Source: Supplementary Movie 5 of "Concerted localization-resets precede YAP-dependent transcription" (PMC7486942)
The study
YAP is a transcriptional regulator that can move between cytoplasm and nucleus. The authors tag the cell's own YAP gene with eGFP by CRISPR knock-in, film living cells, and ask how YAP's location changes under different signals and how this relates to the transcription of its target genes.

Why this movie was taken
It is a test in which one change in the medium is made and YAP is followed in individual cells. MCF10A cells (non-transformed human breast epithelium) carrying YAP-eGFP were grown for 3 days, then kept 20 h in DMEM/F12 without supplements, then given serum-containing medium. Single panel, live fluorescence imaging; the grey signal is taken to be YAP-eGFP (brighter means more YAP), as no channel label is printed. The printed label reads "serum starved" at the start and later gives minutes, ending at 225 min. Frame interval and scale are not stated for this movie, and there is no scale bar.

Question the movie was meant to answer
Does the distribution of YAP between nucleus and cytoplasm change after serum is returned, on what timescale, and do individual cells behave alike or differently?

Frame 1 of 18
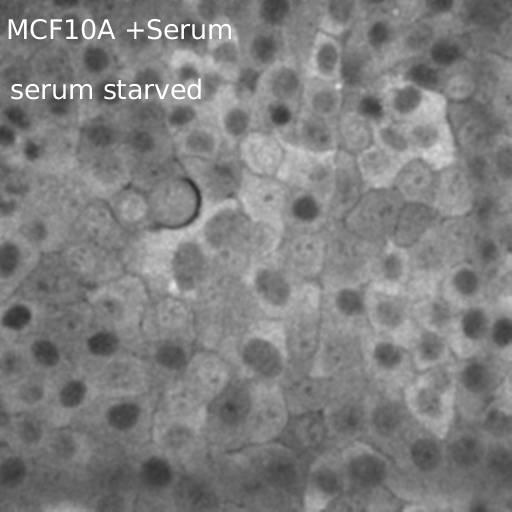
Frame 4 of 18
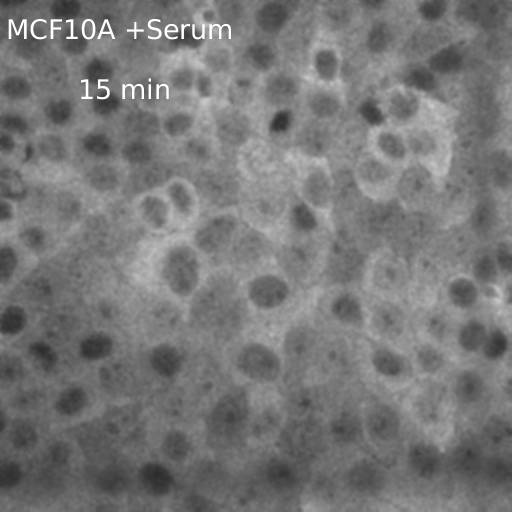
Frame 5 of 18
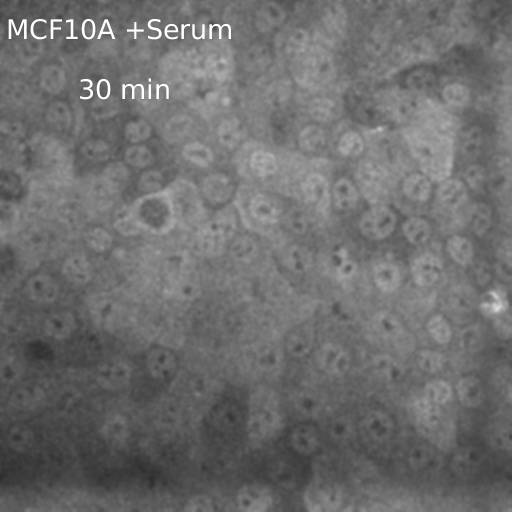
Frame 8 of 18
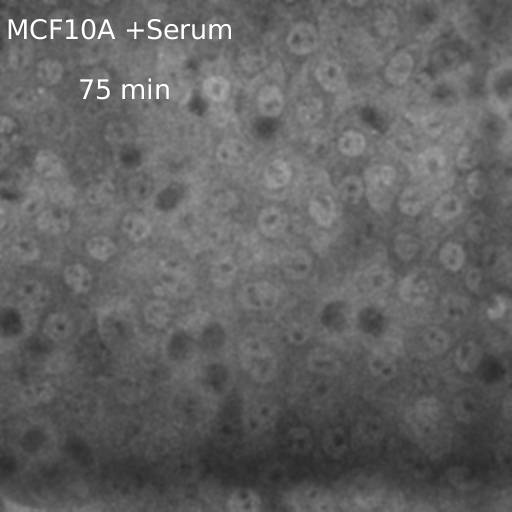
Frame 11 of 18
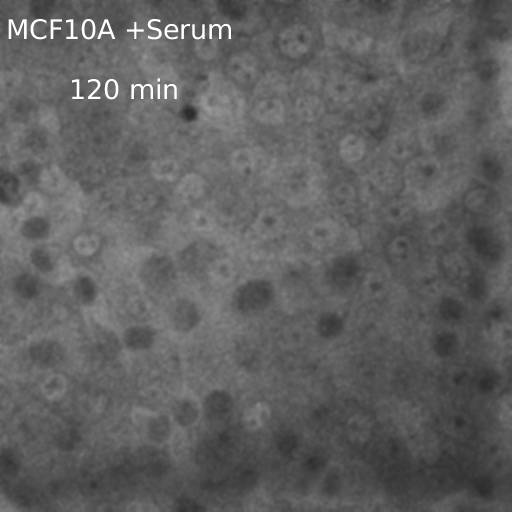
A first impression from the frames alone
Nuclei that empty again sit where strongly YAP-poor nuclei sat under starvation, as if cells return to an individual set point. Seen: a large oval YAP-poor nucleus is central at baseline and 15 min. That place is filled or equal to cytoplasm from 30 to about 90 min, and a disc of similar size and shape is back by 105-120 min. The adjacent pair is also YAP-poor at 15 min, near equality at 30-45 min and YAP-poor again in almost the same two places at 60-90 min, while surrounding nuclei stay filled. Inference: serum may cause a transient excursion in these cells, after which each returns to its own prior localization. Response duration would then depend on a cell-intrinsic or local mechanical memory more than on serum itself. The notes describe the re-exclusion but do not ask whether the starved state predicts it.

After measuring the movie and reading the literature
YAP-poor nuclei empty again soon after serum
After serum returns, a cluster of large nuclei fills with YAP, empties back near its starved level by about two hours and then appears to fill again; across 31 followed nuclei the starved YAP level did not reliably forecast which ones emptied, so a fixed set point for each cell is not shown.

Starved MCF10A cells keep YAP out of many nuclei, and serum drives it in. The reader saw a large central nucleus and a pair to its right fill and then empty again in place. That is correct, but the conclusion drawn from it, that each cell returns to its own set point, does not pass its main test.

The central nucleus can be followed by its size, shape and nucleoli. Its nuclear-to-surround ratio is 0.73 starved, about 1.0 at 30-75 min and 0.70 at 120 min. Its three large neighbours do the same, 4 of 4, but they may share cytoplasm and count as one or two cells. In the pair, only one nucleus was strongly YAP-poor when starved. Random positions vary by about 0.08, so the dips are real. The movie holds one true starved image, repeated three times.

Of 36 hand-tracked nuclei 32 filled, 31 could be assessed later, and 16 of 31 emptied again. The starved image did not reliably tell which: 7 of 10 strongly starved-dark nuclei re-emptied against 9 of 21 others (P=0.25), and the rank correlation was 0.33 (P=0.07), or 0.30 with the central cluster counted once. The 15-min image, already after serum, did better: 15 of 23 against 1 of 8 (P=0.015), correlation 0.52, but the count depends on the cut. An automatic selection agreed weakly at 105-120 min and not at 90 min. Away from my tracked nuclei the pattern did not return at 105-120 min, so tracking bias is not excluded. Timing of emptying was not predicted among the 19 that emptied.

The central cluster also does not stay at its starved level: three of the four are near equality by 165-195 min and the fourth by 195 min, with positions less certain then. This fits a synchronised pulse that breaks into individual fluctuations. Cause is untested; there is no nuclear marker, z-stack or repeat, and no second movie with a starved baseline.

The paper reports the main event: the response decorrelates, many cells deplete nuclear YAP, and Fig. 3f shows one nucleus dark, filled and dark again. Fig. 5 and Supplementary Fig. 2 do not address it. The nearest related idea that I opened is basal nuclear NF-kB shaping its later entry. What is left as new is a possible soft bias in one field, testable on the authors' SiR-DNA tracks.

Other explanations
1) Fixed cell-intrinsic or local set point, about 10%: for, weak positive correlations; against, the starved-image tests above, refilling of A-D, starved-dark V, AA and Y at 0.88 or above at 105-120 min and X only to 0.87, while N, Q, AN, near equal when starved (0.91-0.97), fall to 0.68-0.73. 2) Association made by hand tracking or selection, about 15%: for, 15-min steps, unblinded tracks, and no pattern return at 105-120 min in the area away from tracked nuclei (z 0.7-1.2; 2.0-2.9 at 150-180 min); against, automatic test at 105-120 min. 3) Other cells entering focus, about 5% for C; not excluded for small late discs such as one near x=195,y=338 at 45 min with no clear parent. Against for C: shape and nucleoli, dark area 877 px at 15 min and 1058 px at 120 min. No z-stack or nuclear marker exists in the movie, so focus cannot be fully tested. 4) A-D share cytoplasm: no clear border separates several of them, and Movie 4 has a four-nucleus cell; the cluster may be n=1-2. 5) Crowding: neighbour distance vs late state rho -0.09 to 0.18, so unsupported with a crude measure; mechanical memory itself cannot be tested here. 6) Static shading: nuclear-scale correlation is about zero at 45-60 min and returns at 105-120 min (z 4.4-4.5), so unlikely to be all of it.

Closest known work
PMC7486942 (source, opened): the same movie and the same fill-then-empty response; left over is only whether pre-stimulus state biases which cells empty. PMC6418260 (opened, passages): basal nuclear NF-kB speeds LPS-induced entry; same idea that baseline localization matters, different factor, compares cell types, entry and not return. PMC10953556 (not opened, abstract): YAP import then export under flow. PMC8767199 (not opened, abstract): mitotic reset of YAP in embryos.

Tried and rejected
My first claim that the most YAP-poor cells empty first (rho 0.49) is withdrawn: it rested on counting never-emptied nuclei as last; among 19 re-emptiers rho is 0.09-0.32, none significant. Four tracks (G, E, M, W) never filled to 0.95 and were removed. Raw pixel correlation is positive even at 30 min when nuclei had filled (0.36), so it mixes whole-cell brightness or shading. Starved-frame correlation 0.39 (P=0.026) in all 33 tracks falls to 0.32 (P=0.14) in the inner field (n=23), 0.37 (P=0.056) without A-D. 2x2 counts depend on the cut (P 0.015 to 0.29). Peak filling did not predict late ratio (rho 0.12). Movie 4 pattern persistence was uninformative. K and E could not be followed to 105 min.

